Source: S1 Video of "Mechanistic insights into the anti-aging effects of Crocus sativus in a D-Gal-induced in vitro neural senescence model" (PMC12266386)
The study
The authors use cultured human SH-SY5Y neuroblastoma cells as a neural ageing model. Cells are exposed to D-galactose (200 mM, 24 h), a sugar used to induce senescence, with or without 24 h pretreatment with a hydroalcoholic saffron (Crocus sativus) extract, and are compared with control cells.

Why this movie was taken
It shows the control cells, as the reference for two companion movies (D-galactose alone; saffron extract then D-galactose). Live cells on coated glass-bottom wells were filmed by label-free holotomography (Nanolive 3D Cell Explorer-fluo, dry 60x/0.8 objective). There is no dye or fluorescent marker; the greyscale contrast comes from the optical properties (refractive index) of the cells themselves. Single panel. The methods give one image every 10 min; the file has 360 frames, about 166 distinct, so many are repeats. No clock or scale bar is visible in the first and last frames, and the total duration is not stated.

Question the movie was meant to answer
What do the shape, internal appearance, movement and cell-to-cell contacts of control SH-SY5Y cells look like over time, for comparison with the treated cells?

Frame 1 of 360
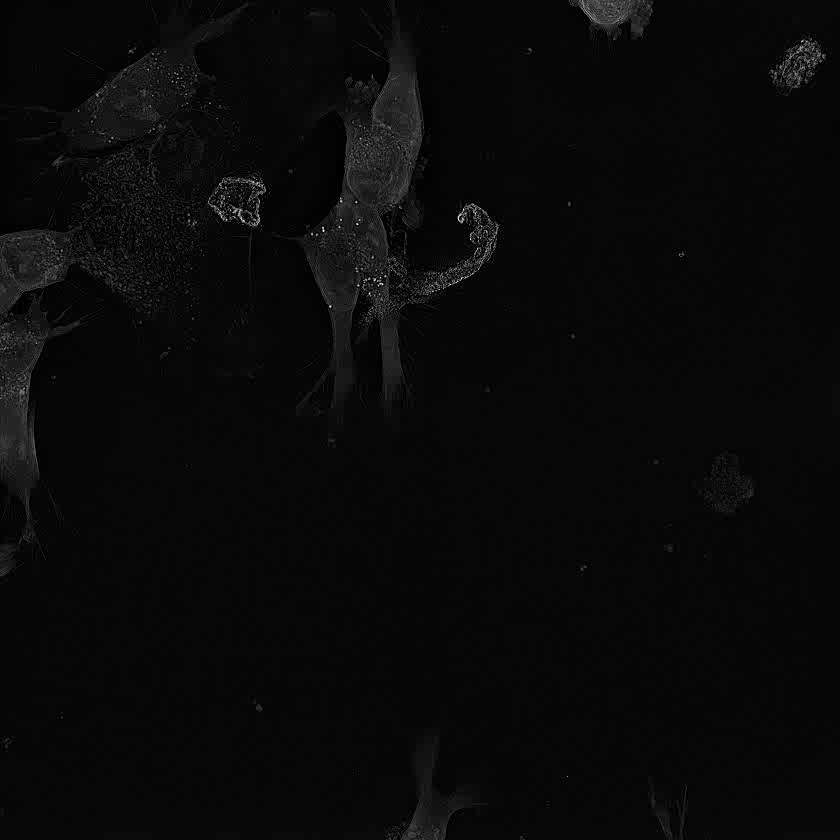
These are SH-SY5Y cells, a dividing, neuroblast-like human line that crawls on the coated glass using actin-driven protrusions and extends short, microtubule-supported processes that can become neurites. Refractive index supplies the contrast, so protein-rich cytoplasm stands out from medium, and lipid-rich or densely packed organelles stand out most. Untreated cells set the baseline for shape, motility, contacts and granule load; in other work, senescent cells often become larger, flatter and more granular, which is what D-galactose is meant to provoke in the companion movie.

At the start the culture is sparse and the cells are attached and polarised. Several have spindle-shaped bodies drawn out into broad processes that end in fine, filopodium-like spikes, the structures that probe and grip the substrate. Three or so cells adhere as a cluster, bodies pressed together and two processes running in parallel, while much of the glass is unoccupied, leaving room to migrate. Oval nuclei show faintly in some bodies, and small, highly refractile granules beside them are probably lipid droplets or lysosomes. A rounded, knobbly cell at the field's edge could be dividing, newly settled or blebbing as it dies. The stippled patch between cells is probably a very flat cell: its granules gather beside a faint, large nucleus-like outline, and its thin lamella hardly rises above background. The isolated ring-shaped and folded granular bodies lack cell structure and are probably remnants or deposits. One frame cannot show movement.

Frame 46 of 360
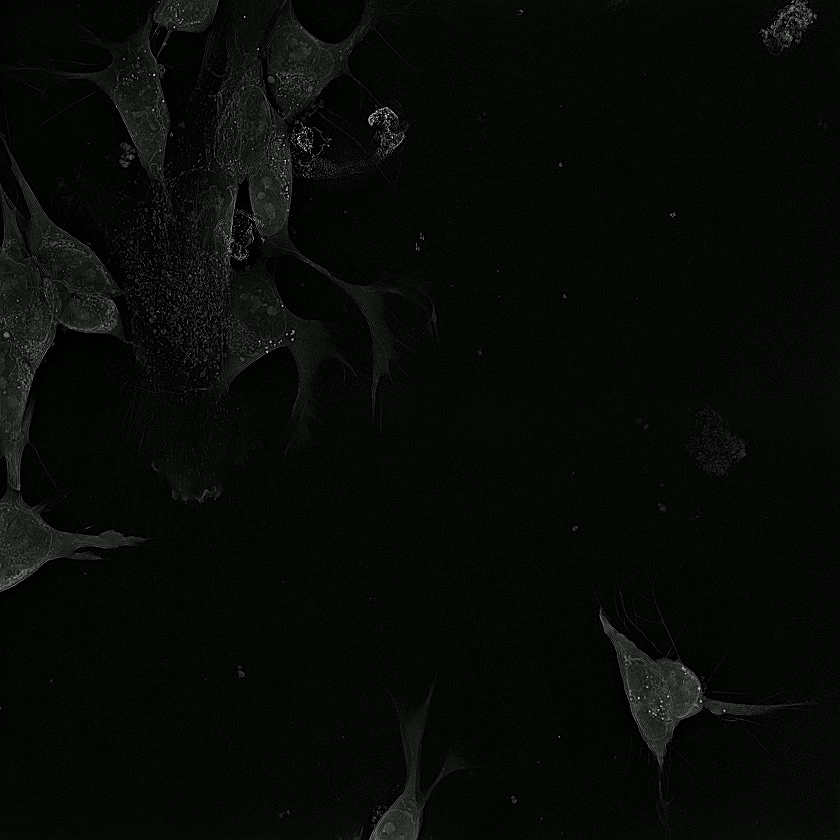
The control cells are migrating, remodelling their processes and dividing. The spread cell at the upper left rounds up on thin retraction fibres, and a dense band forms across it, as a metaphase plate would. One image later a furrow pinches the cell into two lobes, with a dense mass at each far side, so chromosomes have separated and cytokinesis has begun. Mitotic chromosomes appear as such dense, rod-like regions in other label-free refractive-index work (PMC6912651). Two daughters then flatten and spread, and one has elongated into a spindle by now. At the stated 10 min per image, rounding to separation takes about 40 min, a yardstick for other rounding cells. From the lower edge a cell arrives processes first, with its body following. Its two-lobed body now could be two cells or one with two nuclei. In the cluster, cell bodies rearrange and the lowest loosens from its partners, while parallel processes become branched, fan-ended arms, probably by actin-driven protrusion.

The flat cell extends steadily: its granules shift together beside the large oval nucleus, and its far edge now forms a ruffled lamella. It may be the large, flat, substrate-adherent type known in this line (PMC12289780), or a spontaneously senescent cell, so flat granular shape alone cannot mark D-galactose damage.

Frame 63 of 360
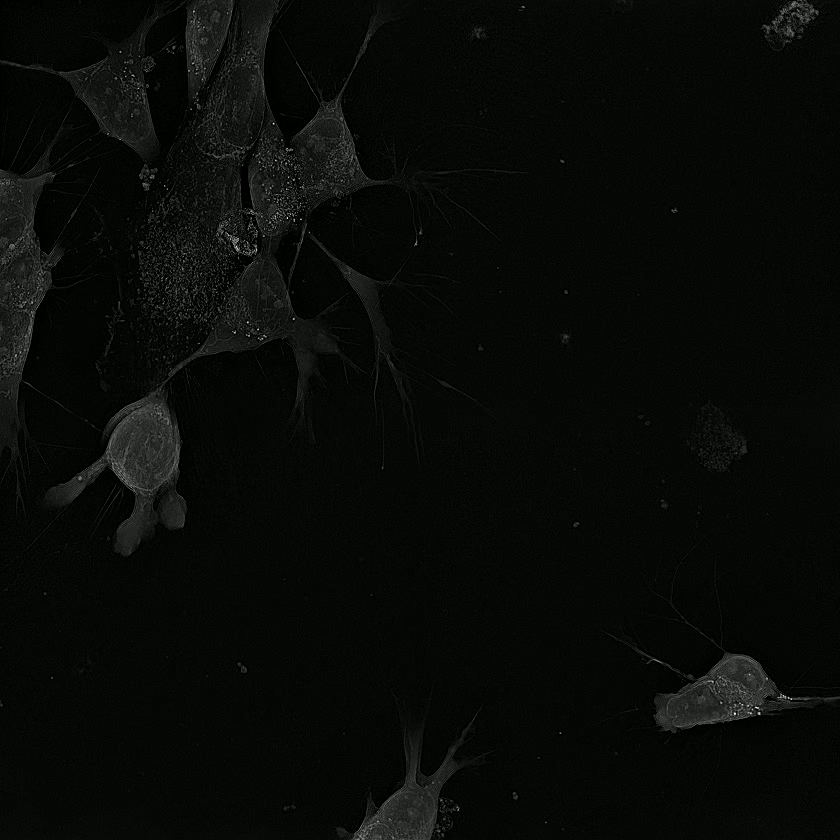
The control cells are meeting, pulling back and re-polarising. The cell entering below the left cluster pushes a forked process toward the flat cell until its tip reaches or nears the ruffled lamella. In the next step a compact cell with blunt, bulbous lobes sits there, joined to a neighbour's tapering process, while the lamella has collapsed. This is probably the same cell, its body hauled forward by actomyosin contraction after contact. The lamella's withdrawal resembles contact inhibition of locomotion. The jump hides its path, so identity is uncertain; rounding for mitosis or stress blebbing are alternatives.

The isolated two-lobed cell lets go of one arm, leaving thin retraction fibres, then swings its body and forms a broad, briefly ruffled front on another side. Two nucleus-like outlines stay together, so a binucleate cell or an adherent pair both remain possible. In the upper cluster, the outermost cell settles against its neighbour and fans out long filopodia. The granular arc there vanishes; whether it was engulfed or detached is not visible.

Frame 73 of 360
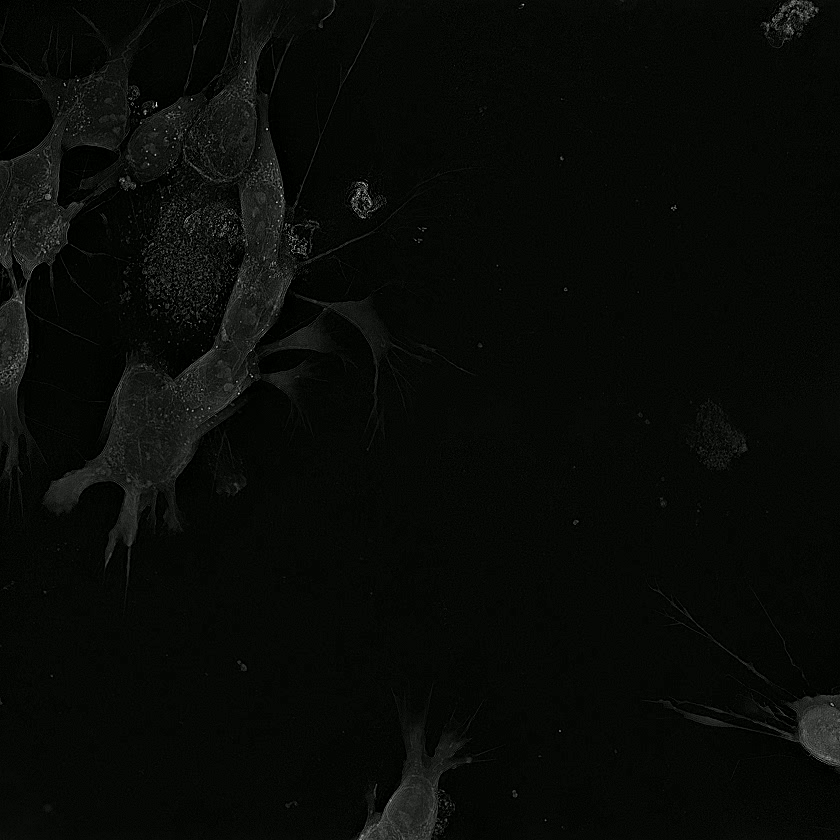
The control cells are consolidating contacts around the flat cell while others re-polarise. The compact cell below it flattens quickly: its blunt lobes widen into spike-tipped lamellae and one large nuclear outline comes into view. No daughter pair appears, so its rounding was probably a brief contraction between crawling phases, which weakens the mitosis and dying-cell alternatives. Its neighbours elongate and press end to end, forming a nearly continuous chain, probably by adhesion and actomyosin tension. The outermost cell withdraws its fan of filopodia as it joins, leaving a few long fibres. Above, a spindle cell shortens and cells at the left edge come into near contact with that group. The flat cell's granular region becomes more compact, through retraction or neighbours covering it. Refractile clumps now lie outside the chain, possibly debris displaced as the cells closed up.

The isolated cell abandons its broad front and retreats out of view, rounding on long retraction fibres. Only one body remains visible, so whether it was binucleate or a pair stays open; mitotic rounding is possible.

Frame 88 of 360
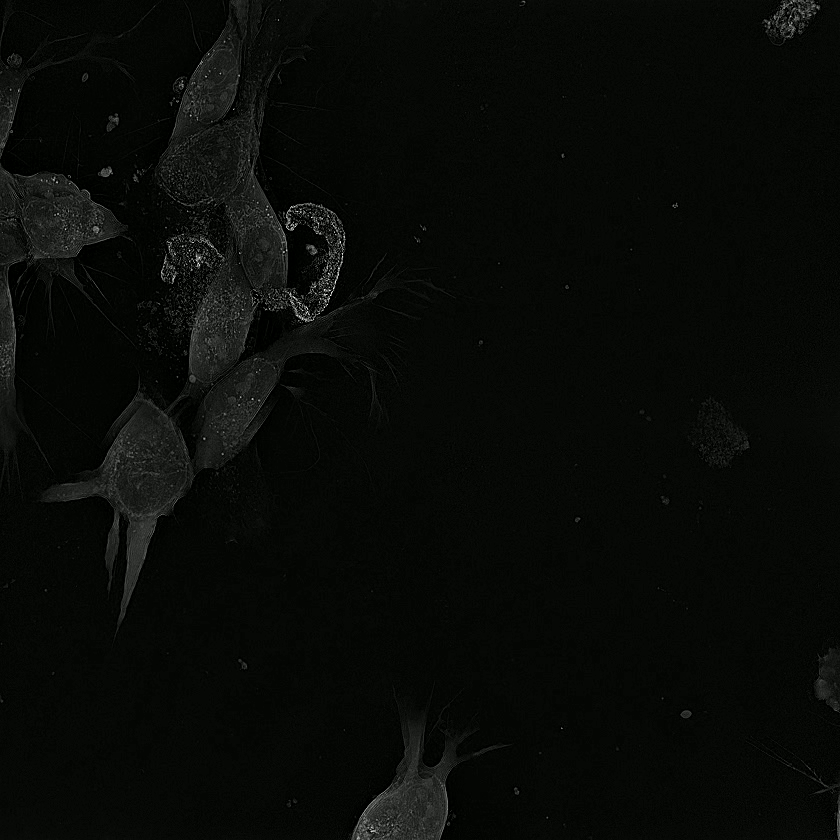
The control cells are loosening the chain into sliding, overlapping neighbours, while the isolated cell tears free of an anchored process. The isolated cell re-spreads with a nucleus-like outline, weakening the mitosis reading, and keeps one long process gripping the glass as its body leaves. The stem then thins to a thread and parts, leaving a small oval fragment where the tip had held. The tip's adhesions probably outlasted the stem under tension. A lobed body at that edge cannot be identified.

As the middle cells shift over the flat cell's granular territory, that region shrinks. On the chain's opposite side, two refractile clumps become the ends of one continuous crescent within a few images. It resembles the arc that lay beside the cluster at the start and is as dense as a deposit fixed on the glass, far denser than the flat cell's ruffled edge, so it is probably a folding debris sheet rather than a cell margin. A similar crumpled sheet, once the separate ring-shaped body, now lies over the flat cell.

The outermost chain cell merges its broad arms into one filopodia-tipped process and pulls partly free of the compact cell, whose lamellae narrow into tapered processes. The left-edge group withdraws, then points a short protrusion back.

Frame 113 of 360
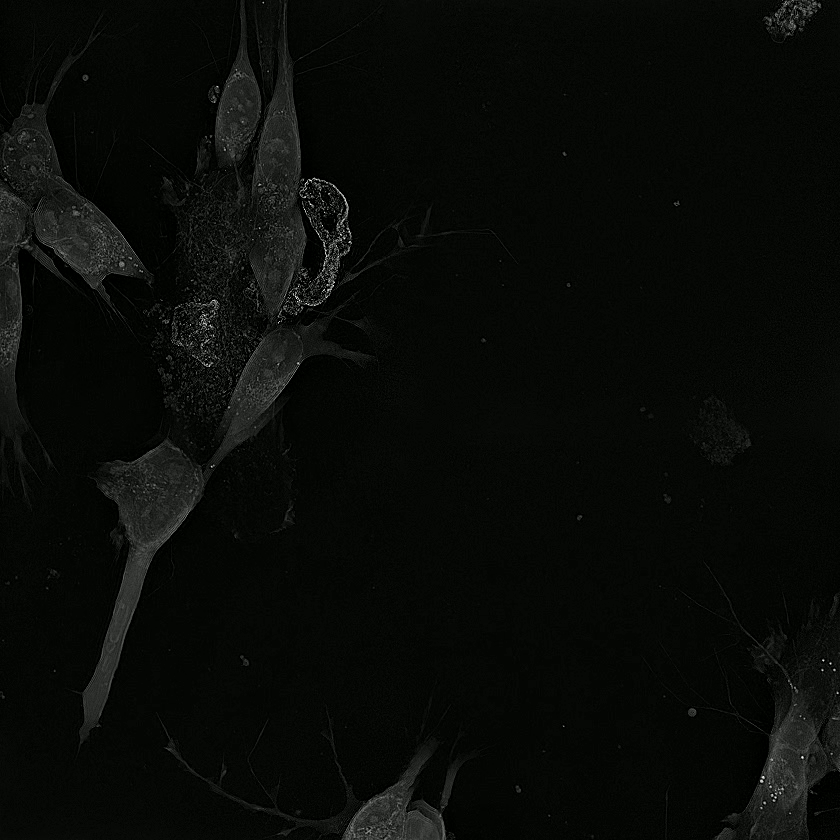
The control cells are clearing off the flat cell, which spreads again. Two middle chain cells overlap, then draw out into spindles along its flank, probably by crawling over one another. The flat cell's granular territory then widens between them, and the crumpled refractile sheet lying on it shifts toward the compact cell, probably dragged by moving cell surfaces. The rounded, stippled body above it fades into this territory, so it may be the flat cell's own thicker region flattening, or a neighbour spreading thin. A faint lamella beyond the chain fits a cell reaching underneath. The crescent persists while narrowing into a loop; actin ruffles usually turn over within minutes, so its persistence also favours a debris sheet.

The compact cell withdraws its side arms and commits to one long, thick process, a polarisation probably stabilised by microtubules. A left-edge cell briefly compacts, then elongates toward the flat cell. At the lower edge, a long branched process grows late from the cell pair there. Cells with clustered refractile granules, possibly lipid droplets, enter at the lower right, so controls too vary in granule load; the oval fragment left near them stays in place and rounds.

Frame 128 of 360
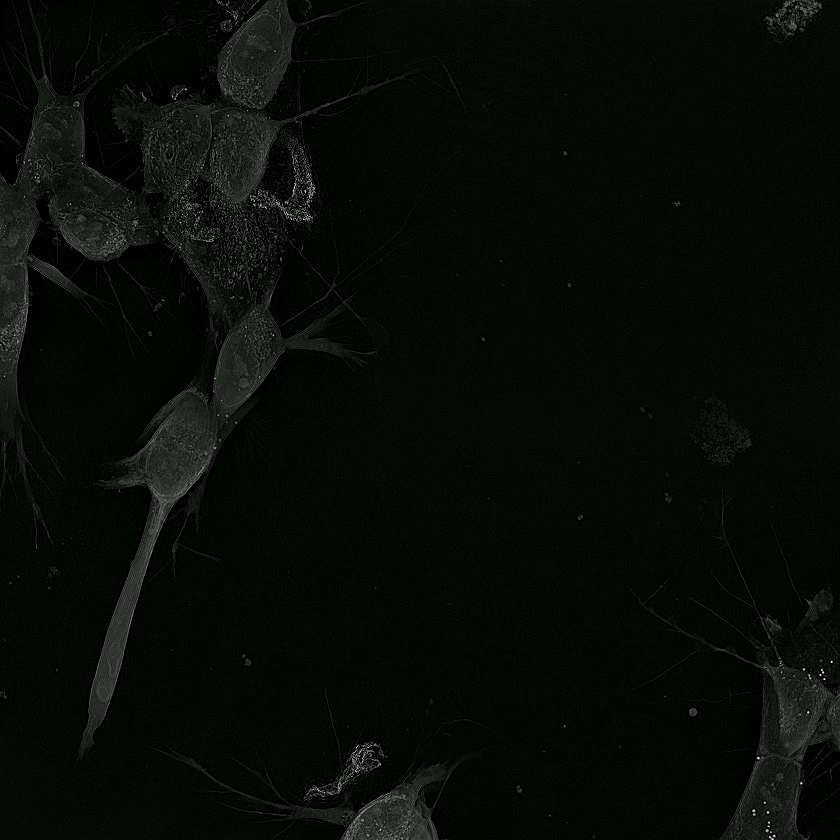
The control cells are drawing the flat cell's group together, probably by actomyosin pulling through shared adhesions. The stippled body above the flat cell's granular territory thickens into a convex body with a fibrous-looking interior, and ends beside its neighbour as one of two compact bodies. It may be the flat cell's own nuclear region contracting or a neighbour heaped on top, since a spindle cell slides over it midway. The territory then shrinks quickly to a wedge, tethered by tapering strands to the two lower cells. The refractile sheet on it unfolds, then crumples against the contracting group, and the crescent thins and shifts with the same group, so both are probably stuck to cell surfaces.

The compact cell hauls its body toward its neighbour while the tip of its long process stays nearly fixed. I took that process as a new polarity, but it now acts more as a trailing anchor. The left-edge cell retracts its point, rounds and reaches the group with a ruffled edge.

A similar folded sheet appears abruptly beside the lower-edge cell, far from the flat cell, which supports settled debris.

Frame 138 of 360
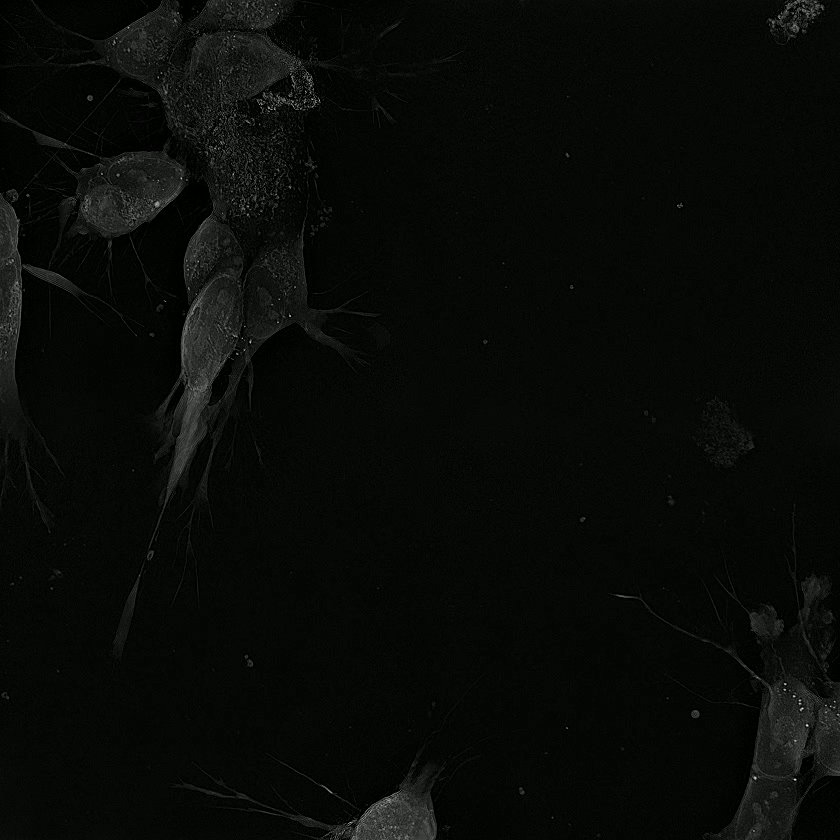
The control cells complete a crawling step, and a cell hidden in the heap emerges. The compact cell advances while its long process stays anchored, with only a small slip at the tip. In the last step the process thins to a thread and its tip pulls inward before gripping again, which confirms it as a tail whose adhesions partly yield, probably to rear actomyosin contraction. Its neighbour spreads toward the flat cell, leaving the branched arm almost fixed.

One strand I called a tether of the flat cell thickens into a slender, granule-bearing cell. It bridges from the left-edge cell to the compact cell, then lets go and rounds up on the latter. It may be one of the two compact bodies sliding down. The refractile sheet disappears from the flat cell as the group rearranges, so it was folded under, displaced or shed. Uncovered, the flat cell's granular territory widens again below a nucleus-like body, and the crescent folds and moves with it.

The left-edge cell detaches as an oval with two rounded compartments, perhaps overlapping cells, while its upper neighbour joins the group. The lower sheet collapses against the flank of the lower-edge cell, leaving only refractile traces, so it was loose rather than fixed to the glass.

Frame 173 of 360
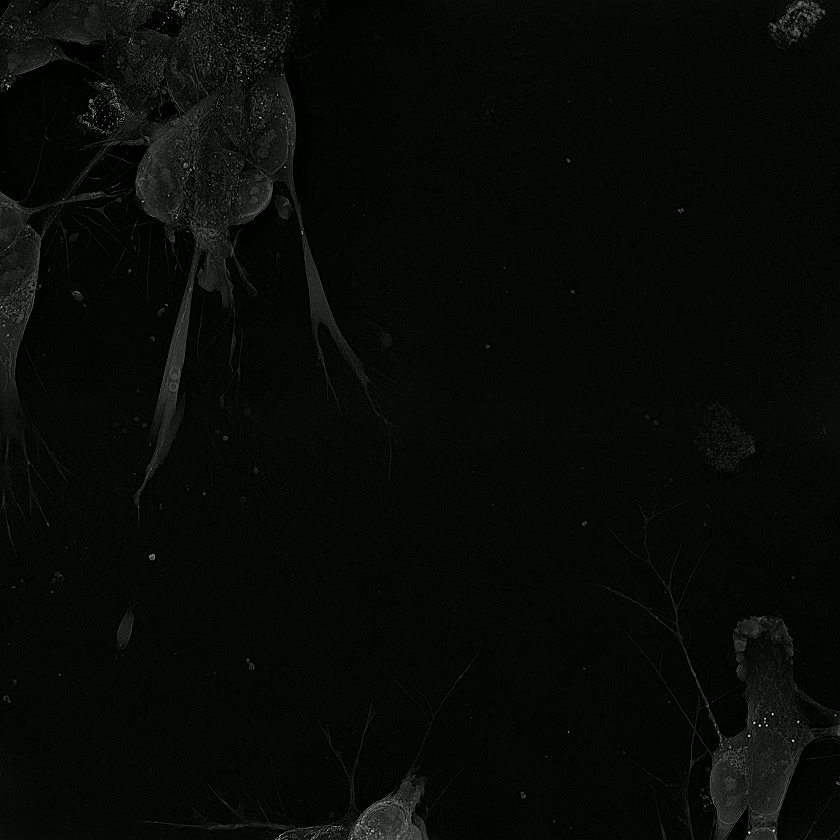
The control cells are pulling into a tighter heap, with bodies moving quickly while their processes stay anchored. The compact cell's tail snaps: its stem recoils, but a lens-shaped fragment stays on the glass to the end. After its earlier slip, the tip held and the thread broke. The compact, slender and neighbouring cells then press together with a fan of lamellae behind them, and in the last two steps their bodies slide toward the flat cell. Two long processes remain and lengthen outward, probably by actomyosin hauling on the bodies while the tips grip and grow.

The flat cell's lower end narrows to a strand and shortens toward the heap, but its granules stay spread over the heap's upper side, so the cell contracts at one end rather than collapsing. The oval cell becomes a single tapered body, briefly bridges to the left-edge cell, and probably joins the heap. The crescent leaves its place, and similar loops appear elsewhere, one only transiently, as loose debris would.

At the lower right, a droplet-bearing cell consolidates its knobbly protrusions into one thick process with a ruffled or blebbing tip, beside a lengthening, branched neurite-like process. The older oval fragment disappears as a process from below reaches it, dislodged or taken up.

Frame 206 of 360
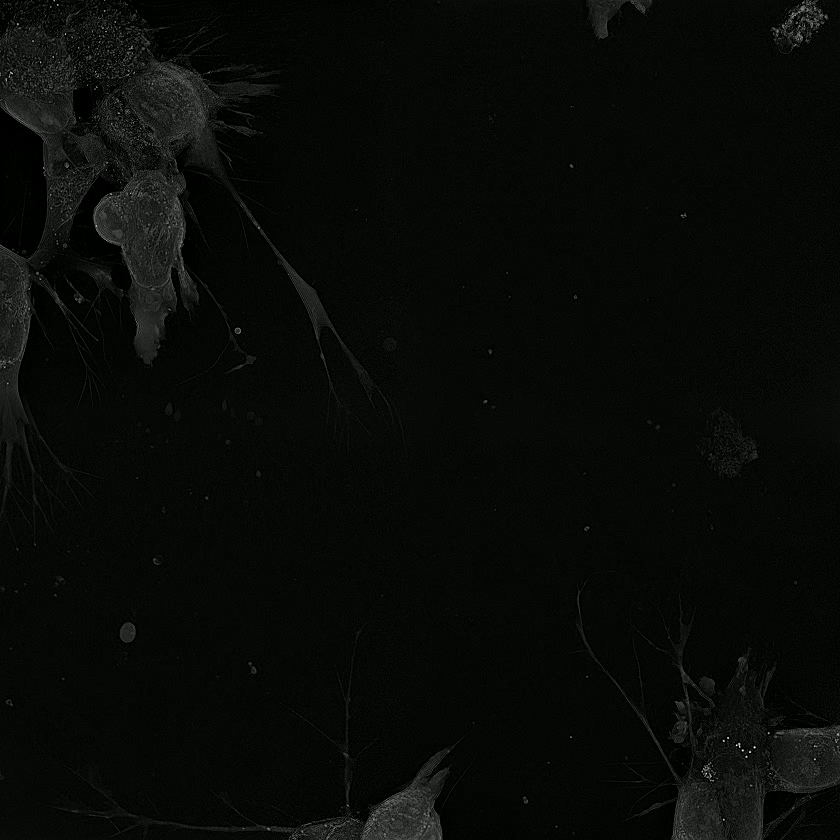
The control cells are breaking up the tight heap by sending a cell back out, while one long process keeps its grip. The left of the two long processes stops growing and withdraws within about three images, so only the other remains a lasting anchor. A cell then pushes a new tapering process from the same side and brings out its body behind a broad, lobed lamella, staying joined to the heap by a narrow neck. Its smooth side lobe lasts too long for an ordinary bleb and may hold a nucleus or be an overlapping cell. The other process keeps its fork nearly fixed while its stem thins and slants as the body moves away; that cell finally fans filopodia from another flank. The left-edge group forms a granular bridge to the heap.

The severed tail fragment rounds into an oval, probably a sealed piece of cytoplasm losing adhesion and tension.

At the lower right, the droplet-bearing cell's ruffled front widens, then shrinks to spikes as a blunt cell presses against its flank, possibly contact inhibition. Its droplets stay clustered.

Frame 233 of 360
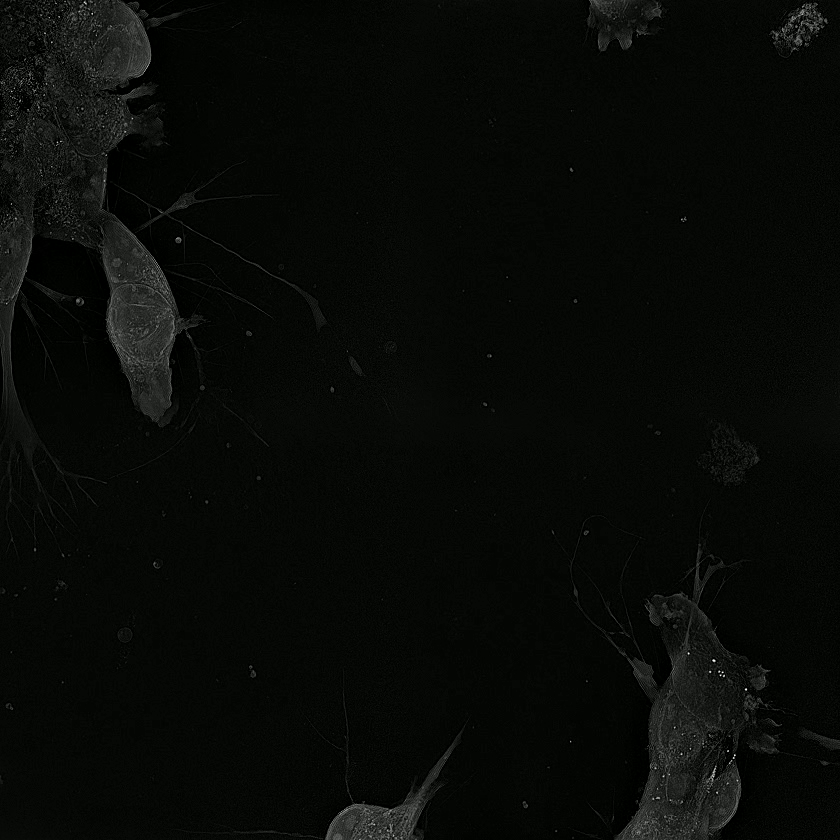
The control cells are sending out not one cell but a pair from the heap, while anchored processes give way. The emerging cell absorbs its side lobe and briefly becomes teardrop-shaped. A separate process widens beside it, and a second body then appears on that track, probably a nucleus and soma hauled along an already gripping process. The two bodies slide against each other and end roughly in tandem behind a broad lamella, still joined to the heap. Behind them the heap spreads into a continuous granular mass, hiding which cell is which.

The long forked process loses its distal branches and thins to a thread, leaving a small fragment on the glass, much as the earlier tail did. That older fragment holds its contrast, then fades abruptly to a faint ring, probably a membrane rupture that released its protein; this suggests my "sealed" piece did not last.

At the lower right, the droplet-bearing group advances behind ruffled or blebbing edges as the blunt neighbour withdraws. The neurite-like process thickens, then retracts to a wedge with branched threads.

